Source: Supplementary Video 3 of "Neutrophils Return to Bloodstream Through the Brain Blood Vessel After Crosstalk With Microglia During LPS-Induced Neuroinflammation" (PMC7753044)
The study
The authors use two-photon microscopy through a cranial window to film neutrophils and microglia in the brains of living, anaesthetised mice. Mice received intraperitoneal lipopolysaccharide (LPS, 1.0 mg/kg daily for 2 consecutive days) to induce inflammation, or PBS as control; imaging was done 6 h after injection.

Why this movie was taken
It compares the brain parenchyma in the two treatments. Left panel: control (PBS). Right panel: LPS. Both are CX3CR1-GFP/+ mice. Green: microglia (GFP). Red: neutrophils (PE-conjugated anti-Ly6G antibody, injected intravenously). Blue: blood vessels (CF405M-conjugated wheat germ agglutinin, WGA, a lectin injected intravenously). Stacks used 1 µm steps to a depth of 40–50 µm. The printed clock runs from 00:00 to 40:00, apparently minutes:seconds, over 41 frames, so about 1 min per frame. Scale bar 100 µm.

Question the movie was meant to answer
How do the microglia in the brain parenchyma compare between control and LPS-treated mice, and what do the labelled cells do during the recording?

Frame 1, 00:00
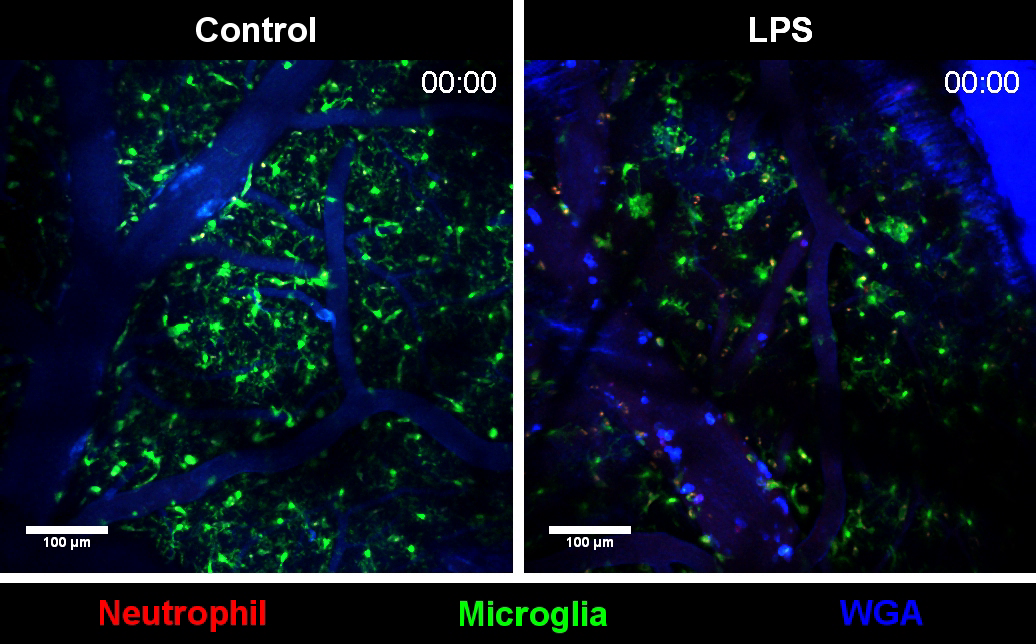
The movie films the outer brain of living mice, where microglia, the resident immune cells, tile the tissue between blood vessels. In healthy brain, their somata largely stay put while fine processes extend and retract, sampling the surroundings. Neutrophils normally remain in the blood, held out by the endothelial barrier. LPS given in the abdomen probably acts mainly through circulating cytokines and brain endothelium, so the experiment asks how systemic inflammation changes microglia and whether neutrophils engage vessel walls or tissue.

In the control, GFP-positive microglia are already dense and evenly spread between WGA-labelled vessels, with small somata and thin processes, and almost no Ly6G signal: a surveying population. After LPS, microglia look sparser and more uneven. Several are swollen or bushy, with short, thick processes, and some form large clumps, consistent with reactive cells, although differences in depth or window clarity could also lower the apparent density. Small Ly6G-positive bodies lie along vessels and apparently between them; some overlap with GFP, which could mean contact, uptake, stacking in depth or autofluorescence. Rounded, strongly WGA-positive cells line the large vessels, probably leukocytes or perivascular macrophages that bound or took up the lectin. Not every GFP-positive cell need be microglial, since monocytes and border macrophages also express CX3CR1. One frame cannot show movement or whether neutrophils have left the blood.

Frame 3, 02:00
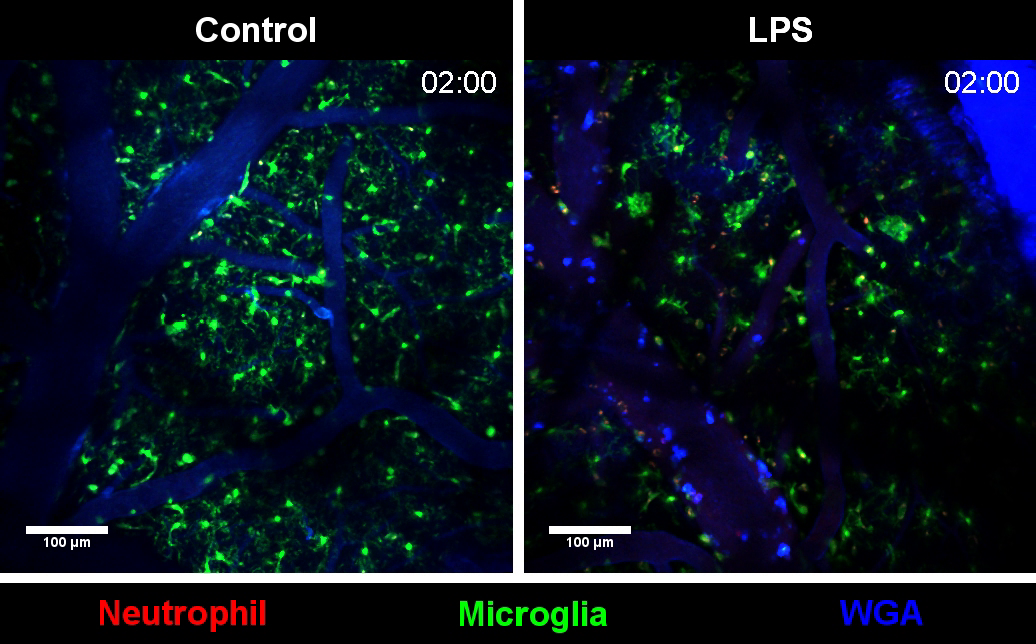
Over these two minutes the microglia hold their territories in both animals. In the control, the somata and the main processes between vessels keep essentially the same layout. After LPS, the bushy cells and the large GFP-positive clumps also keep their place, so the clumps are not visibly assembling. Their edges are not fixed, though: the tapered clump near the forked vessel begins to narrow at its tip, as a cell drawing in a process would.

In the LPS brain, most rounded WGA-positive cells along the large vessel stay at or near their earlier positions. Free-flowing blood cells would be carried away within seconds, so these are probably adherent leukocytes or resident perivascular cells. A few shift slightly, and one bright cell newly appears in the upper-left vessel, either by arriving or by entering the imaged depth. Many small Ly6G-positive bodies also remain in place, with no clear crossing of a vessel wall. The WGA-rich patches on the control vessel and the fibrous LPS border fade together with slight tissue shifts, suggesting a focus change rather than cell loss.

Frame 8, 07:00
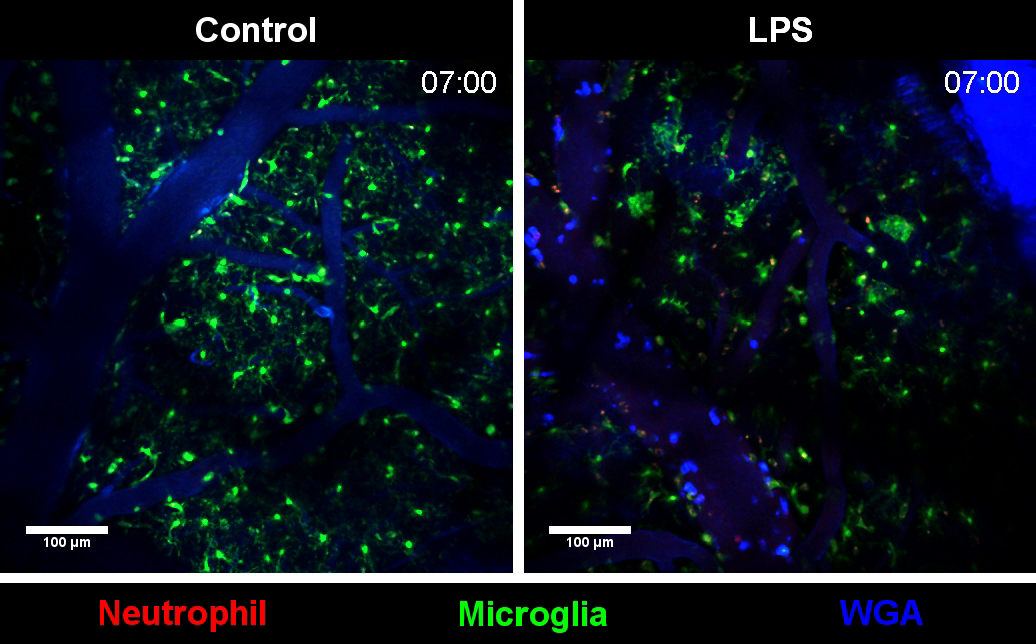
In the LPS brain, the fastest activity is at the vessel wall. WGA-positive cells in the upper-left vessel are gathering: the few seen at 02:00 become small groups along its edges by 07:00. One shifts roughly 25 µm along the vessel in the first minute, then a stretched profile lies about 80 µm farther on, probably the same cell smeared by moving during the stack. Such pauses and slides fit leukocytes slowly rolling or crawling on endothelium, where inflammation typically raises selectins and adhesion molecules. This favours leukocytes over resident perivascular macrophages for these mobile cells, though most in the lower vessel stay attached.

Most mobile cells show little Ly6G, so their type is unsettled. The small Ly6G-positive bodies hardly move, and some may be fragments or autofluorescence. I see no wall crossing.

Microglial somata hold position in both animals, but one LPS clump reshapes: its tip pinches into a separate bead by 03:00 and its footprint shrinks by about a quarter by 06:00, as when a reactive cell withdraws processes. In control, a small round GFP- and WGA-positive cell at the margin of the large vessel creeps about 14 µm and moves onto the vessel surface by 07:00, probably a crawling monocyte or a border macrophage.

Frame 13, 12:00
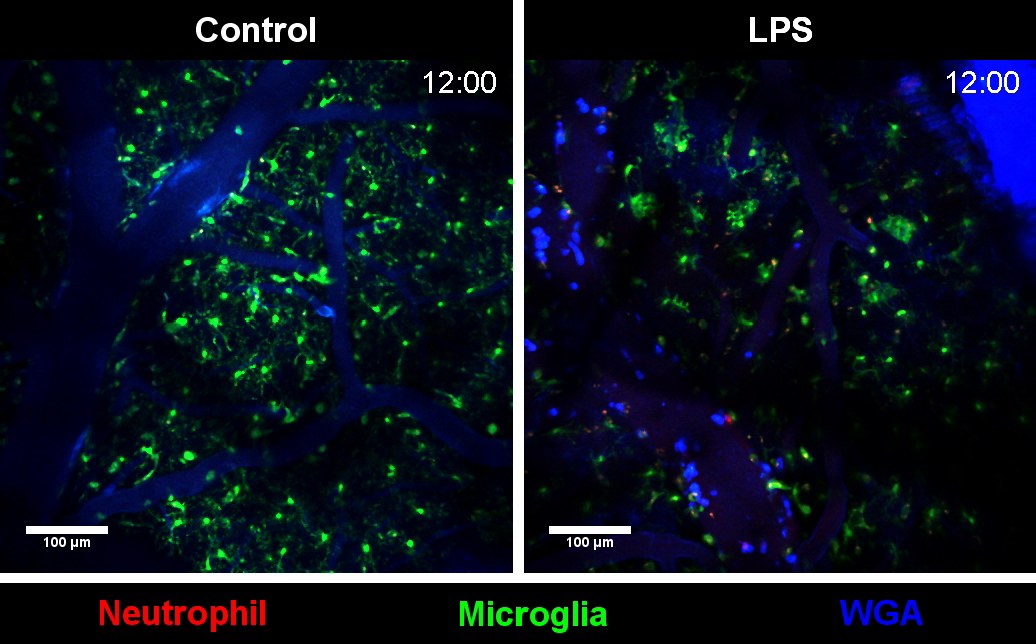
After LPS, leukocyte traffic at the vessel wall quickens while more cells are retained: WGA-positive cell area in the upper-left vessel rises by about half from 07:00 to 12:00. The group at its top grows to a crowded cluster by 11:00, then partly disperses by 12:00. Farther along, cells keep collecting, some stretched along the wall, as expected for crawling or motion during the stack. A small cluster moves about 20 µm in one minute; a similar group about 75 µm nearer the lower vessel at 09:00 is probably the same cells, and is gone by 10:00. Adhesion is therefore reversible, with pauses, slides and likely release.

Some of these cells are probably neutrophils: a Ly6G- and WGA-positive streak shows briefly at 08:00, a Ly6G-positive body settles beside an adherent cell in the lower vessel from about 10:00 and brightens to 12:00, and another farther along creeps about 10 µm. I see no extravasation.

In control, the round GFP-positive cell crawls on across the large vessel, about 22 µm in these five minutes. Patrolling monocytes usually go faster, near 9–12 µm/min in small vessels [PMC5742122], so a slow monocyte or a mobile border macrophage both fit. Microglial somata stay put, while the LPS clump loses its bead by 09:00 and becomes lobed.

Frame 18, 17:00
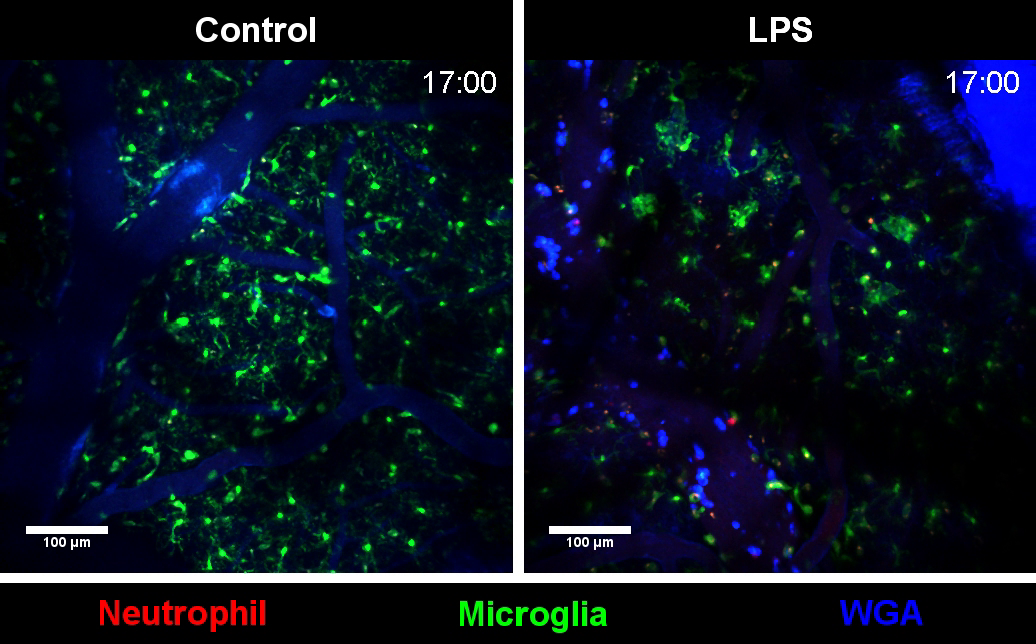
After LPS, leukocytes continue to build up and break away at the vessel wall, so retention looks like a changing balance of capture and release. The WGA-positive group in the upper-left vessel thickens into a compact cluster by 15:00, with a string of cells along the opposite edge. The string is gone at 16:00 and the cluster is smaller by 17:00. An elongated profile in the lower vessel at 13:00 is gone a minute later, which fits fast rolling or detachment.

Other cells hold firmly: a Ly6G-positive body, probably a neutrophil, stays beside the same WGA-positive cell in the lower vessel for all five minutes, as integrin-mediated arrest would allow. At 17:00 another Ly6G- and WGA-positive signal appears near the upper cluster, though a stationary speck lies close by. I see no clear wall crossing.

In control, the round GFP-positive cell is still on the vessel at 17:00, having crawled about 22 µm farther along a fairly straight path at some 4–5 µm/min. Such persistence fits directed crawling better than tethering in place. Microglial somata stay put in both animals. The lobed LPS clump shows ring-like loops, and a nearby arched process still links two GFP-positive cells, so reactive microglia rework their processes without moving.

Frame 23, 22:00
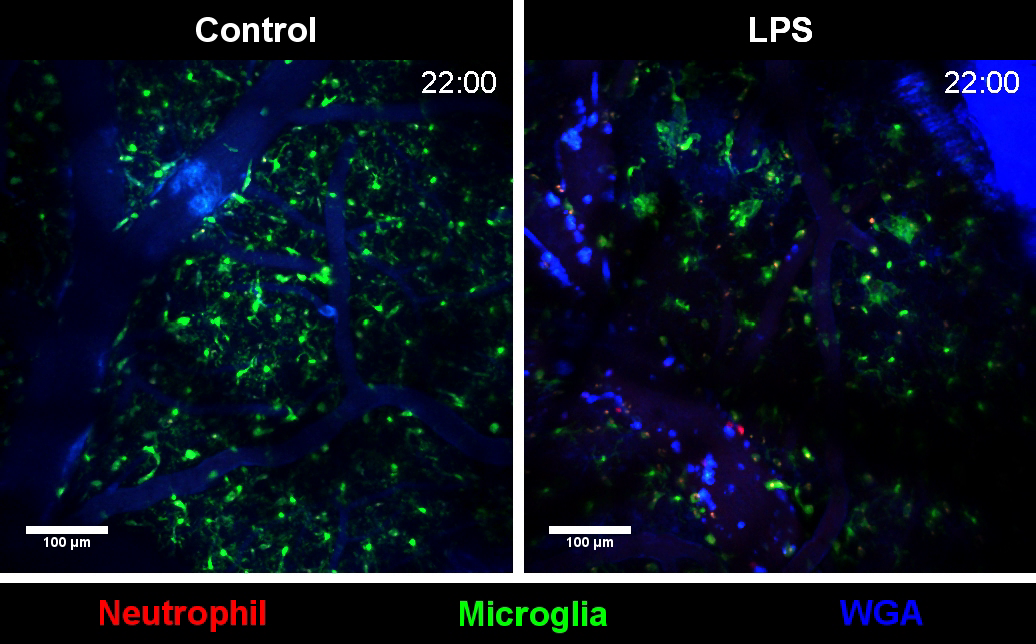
After LPS, leukocyte adhesion keeps turning over and seems to spread along the vascular bed. In the upper-left vessel, WGA-positive cells form strings at 18:00, loosen by 19:00 and join into long, crowded profiles by 21:00–22:00, as expected when cells slow, crowd and stretch under flow, though motion during the stack also elongates them. A new chain collects at the near end of the lower vessel by 22:00. Small WGA-positive cells also line up in a narrower branch from about 20:00, so retention is probably not confined to the largest vessels.

The Ly6G-positive signal near the upper cluster lasts through 18:00, then goes, so it was probably a passing neutrophil. Another Ly6G-positive body appears in the lower vessel by 20:00 and stays. The arrested neutrophil's signal becomes two-part, through either a second arrival or a shape change. None clearly leaves a vessel.

Microglial somata remain in place, but the lobed LPS clump fills into a smoother oval with a paler centre, as if its processes spread or enclosed a space; neighbouring specks stay steady, so focus alone is unlikely. In control, the GFP-positive cell crawls about 19 µm farther but dims, probably through a focus change that also brings a WGA-rich patch on the vessel's surface into view.

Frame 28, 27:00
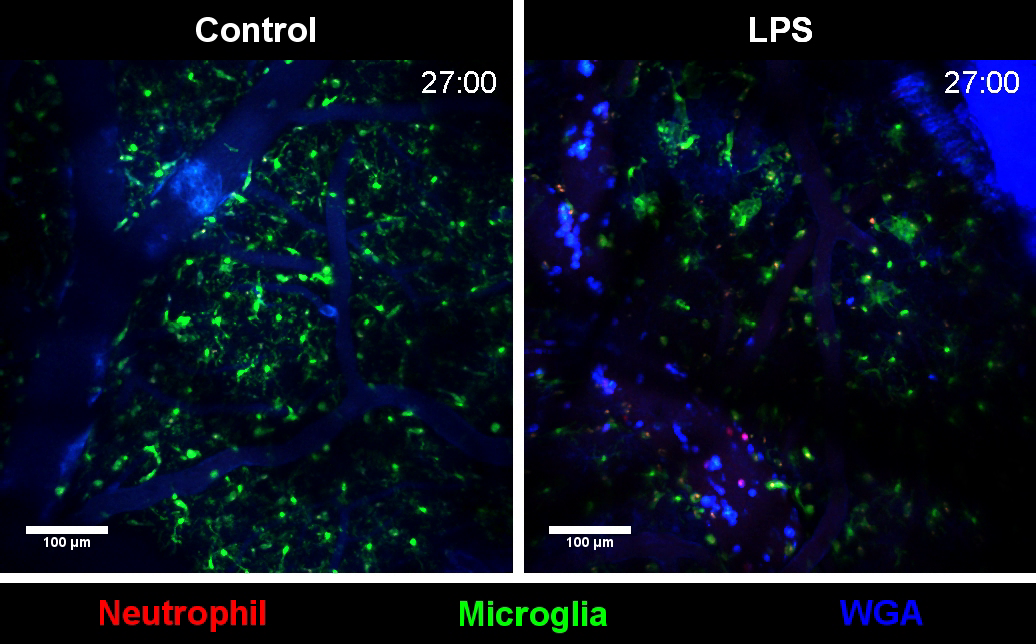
After LPS, leukocytes keep exchanging at the vessel wall, with firm arrest and slow crawling alongside faster release. The WGA-positive chain at the near end of the lower vessel breaks up after 22:00, and a compact cluster forms there by 27:00. In the upper-left vessel, elongated groups loosen by 24:00 and gather again into a column by 27:00. In the narrower branch, one WGA-positive cell appears to advance steadily, about 45 µm from 24:00 to 27:00. At about 15 µm/min this fits integrin-dependent crawling better than rolling, which is usually much faster. Isolated WGA-positive profiles also show in the far tissue from about 24:00, possibly in capillaries.

The long-arrested Ly6G-positive pair outlasts its WGA-positive neighbour, gone by 24:00, and spreads from roughly 15 to 19 µm apart, which favours two neutrophils over one changing shape. Another Ly6G- and WGA-positive body appears in the lower vessel at 27:00, probably newly captured. None clearly exits.

Microglial somata hold position, yet a microglial connection is lost: the arched GFP-positive process joining two LPS cells parts near its middle and its arms are separate by 27:00, as retraction would produce, though a bright round cell beside it fades too and may have left the imaged depth. In control, the GFP-positive cell crawls another 14 µm.

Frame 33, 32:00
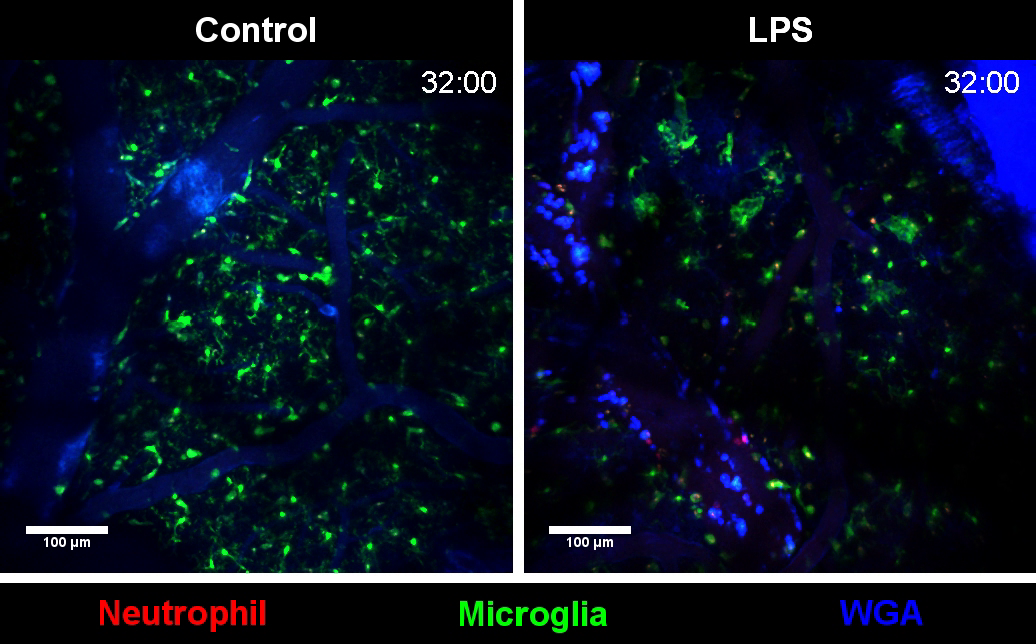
After LPS, capture outpaces release in the upper-left vessel, while the lower vessel redistributes its leukocytes along the wall. In the upper-left vessel, the WGA-positive column loosens at 29:00, then rebuilds; cell area rises about 1.5-fold from 27:00 to 32:00. By 31:00–32:00 rounded cells crowd much of its visible width, so adhesion is no longer confined to a few strings. In the lower vessel, the compact cluster at the near end breaks into stretched profiles by 28:00. A streak roughly 65 µm long lies beside the Ly6G-positive pair at 29:00, probably one or more cells moving during the stack, and separate cells then line that wall.

The pair stays attached throughout, but its trailing member creeps at about 3 µm/min and closes the gap from roughly 19 to 11 µm by 31:00, so slow crawling and rapid movement coexist on the same endothelium. The neutrophil that appeared at 27:00 fades from 29:00 and is no longer distinct by 32:00, consistent with short-lived capture. No cell clearly exits.

Microglial somata stay put in both animals. After LPS, the two arms of the parted process shorten further, one leaving a compact rod, and the oval clump gains a clearer rim. In control, the GFP-positive cell crawls about 16 µm toward the vessel's far side.

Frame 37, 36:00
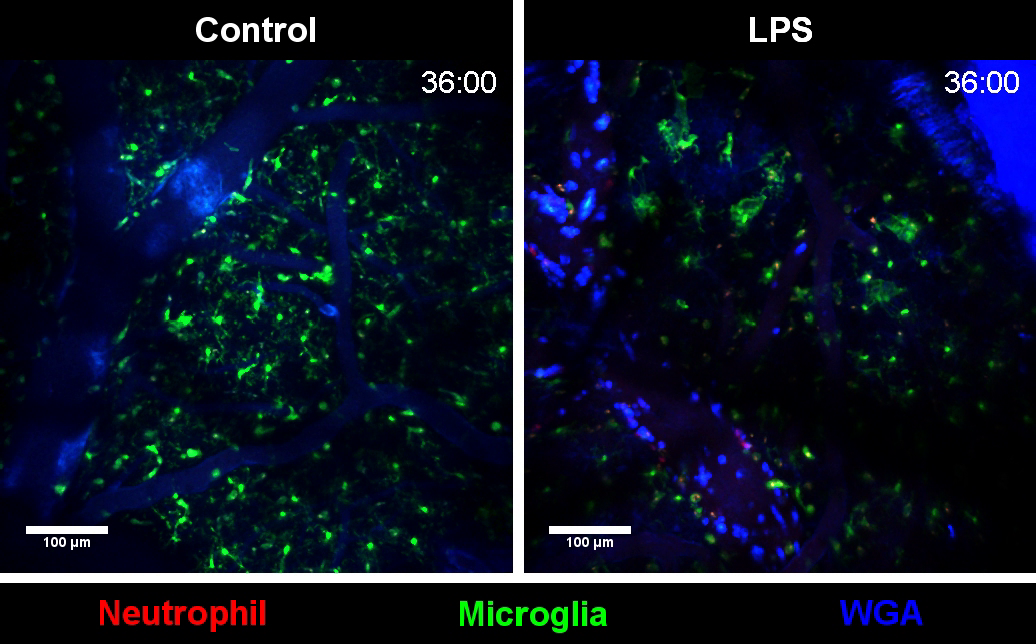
After LPS, leukocytes remain trapped but rearrange, so retention in the upper-left vessel now looks more like exchange than the net build-up seen before. Its dense WGA-positive column thins into separate cells near the top from 33:00, while a compact group persists farther along, and total cell area barely changes. In the lower vessel, a wall-hugging file of cells stretches out by 34:00 and re-forms as clumps by 36:00.

The narrower branch again shows slow movement: a WGA-positive cell seen from 34:00 advances roughly 10 µm/min toward the lower vessel, alternating between elongated and rounder outlines, as crawling would produce. WGA-positive profiles show again in the far tissue, possibly in capillaries.

The long-arrested Ly6G-positive pair holds the same stretch of wall, its brighter member shifting only about 10 µm. Ly6G signal also shows at the upper vessel's far edge by 36:00, perhaps a newly captured neutrophil. None clearly exits.

Control vessels show no comparable recruitment, but the lone GFP-positive cell moves about 13 µm farther and nears the vessel's far margin. Microglial somata stay put in both animals; the rimmed LPS clump extends its tip toward a bushy neighbour, so reactive cells still reach out as well as withdraw.

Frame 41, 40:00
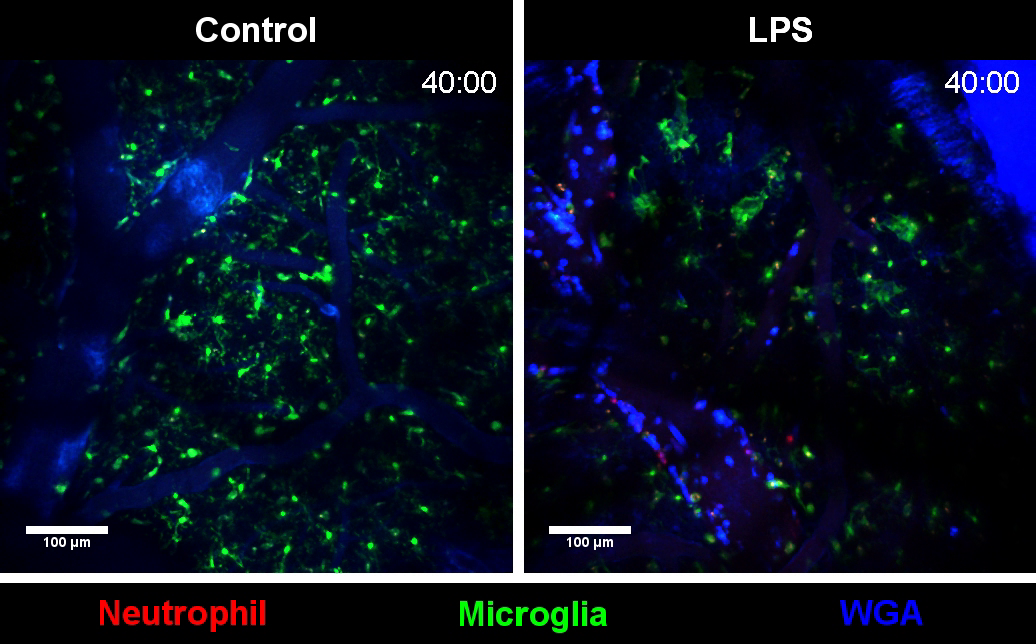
After LPS, leukocytes still exchange along inflamed endothelium at the end of the recording. A WGA-positive cluster appears between the two large vessels at 37:00 and seems to enter the lower one by its far wall. It advances roughly 65 µm from 38:00 to 39:00, then about 20 µm, suggesting adherent cells move in bursts. Cells in the narrower branch nearly stall, so the earlier slow crawling was intermittent.

One member of the long-held Ly6G-positive pair becomes indistinct by 39:00, released or obscured. The other is about 45 µm along the wall from where it sat at 12:00, if it is the same cell, so it creeps rather than stays arrested. At 39:00–40:00 a Ly6G-positive cell with little WGA appears abruptly roughly 45–50 µm outside the lower vessel. A faint WGA-labelled band passes through this spot a minute earlier, so it probably lies in a small vessel; no crossing is seen.

Over 40 minutes microglial somata hold position in both animals, but LPS cells remodel: the rimmed clump's tip now reaches its bushy neighbour, and the arched process is gone. In control, the GFP-positive cell ends near the far margin after travelling about 115 µm in all, at some 3.5 µm/min.

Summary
In healthy brain, microglia survey the tissue from fixed somata while the endothelium keeps most leukocytes in the blood. The control fits this: dense GFP-positive microglia keep their layout for 40 minutes, with no comparable leukocyte recruitment, though one small GFP-positive cell crawls about 115 µm across a large vessel. After LPS, microglia already look sparser at 00:00, with bushy cells and large clumps. They too stay put, but some remodel: a tapered clump loses its tip, turns into a smooth rimmed oval after 20:00 and re-extends by 40:00, and a process linking two cells parts by 27:00.

The largest dynamics in the LPS brain are vascular. WGA-positive cells, probably leukocytes, gather by 07:00, form strings and crowded groups by 22:00, and fill much of the upper-left vessel's visible width by 32:00, covering roughly three times their starting area. They then exchange without much net gain, so adhesion is reversible. One cell in a narrower branch moves at about 10–15 µm/min, as in crawling. A Ly6G-positive pair, probably neutrophils, arrests and creeps beside faster traffic. Endothelial selectins and integrin ligands known from other inflamed vessels probably support this, but are not shown here. No wall crossing is seen.

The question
The movie answers partly. Control microglia are dense and evenly spread with thin processes; LPS microglia are patchier, with roughly half as many soma-like GFP spots, already at 00:00. This fits reactive microglia, but one field per treatment, possibly differing in depth or window clarity, cannot establish lower density or its cause. Somata hold position in both. Large LPS clumps and processes visibly reshape (03:00, 20:00, 27:00, 40:00), while fine control processes are poorly resolved and the focus drifts, so process motility cannot be compared fairly. WGA-positive cells accumulate and exchange in LPS vessels (07:00, 22:00, 32:00, 40:00), while a few Ly6G-positive cells arrest or creep. Entry of neutrophils into tissue is not demonstrated.

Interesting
1. Most accumulating cells are WGA-positive with little Ly6G. They could be monocytes, other leukocytes, aggregates with platelets, or poorly labelled neutrophils. Cell brightness stays near its ceiling, so progressive WGA labelling cannot be excluded. A fixed speck beside the upper-left vessel stays steady, so focus alone does not explain the increase there. Confidence is high for the increase, low for identity. Test with genetic neutrophil and monocyte reporters, a platelet label, and a dextran instead of WGA.

2. One LPS clump and a process linking two nearby cells remodel, while most other bushy cells change little, which favours local remodelling over a field-wide focus shift. Phagocytic vacuoles, process withdrawal, or several cells rearranging could explain it; border macrophages are also possible. Confidence is moderate for remodelling, low for cause. Test with TMEM119 or P2RY12 and CD206 staining, a lysosomal or debris label, and single-plane stacks.

3. Two cells have unsettled positions. The control GFP-positive cell moves at about 3.5 µm/min, slower than the 9–12 µm/min typical of patrolling monocytes in small vessels [PMC5742122], so it may be a slow monocyte or a border macrophage outside the lumen. The Ly6G-positive cell 45–50 µm outside the LPS vessel at 39:00–40:00 probably lies in a small vessel, since a faint WGA band crosses its position. Confidence in extravasation is low. Test with a basement-membrane label, depth-resolved views and longer tracking.

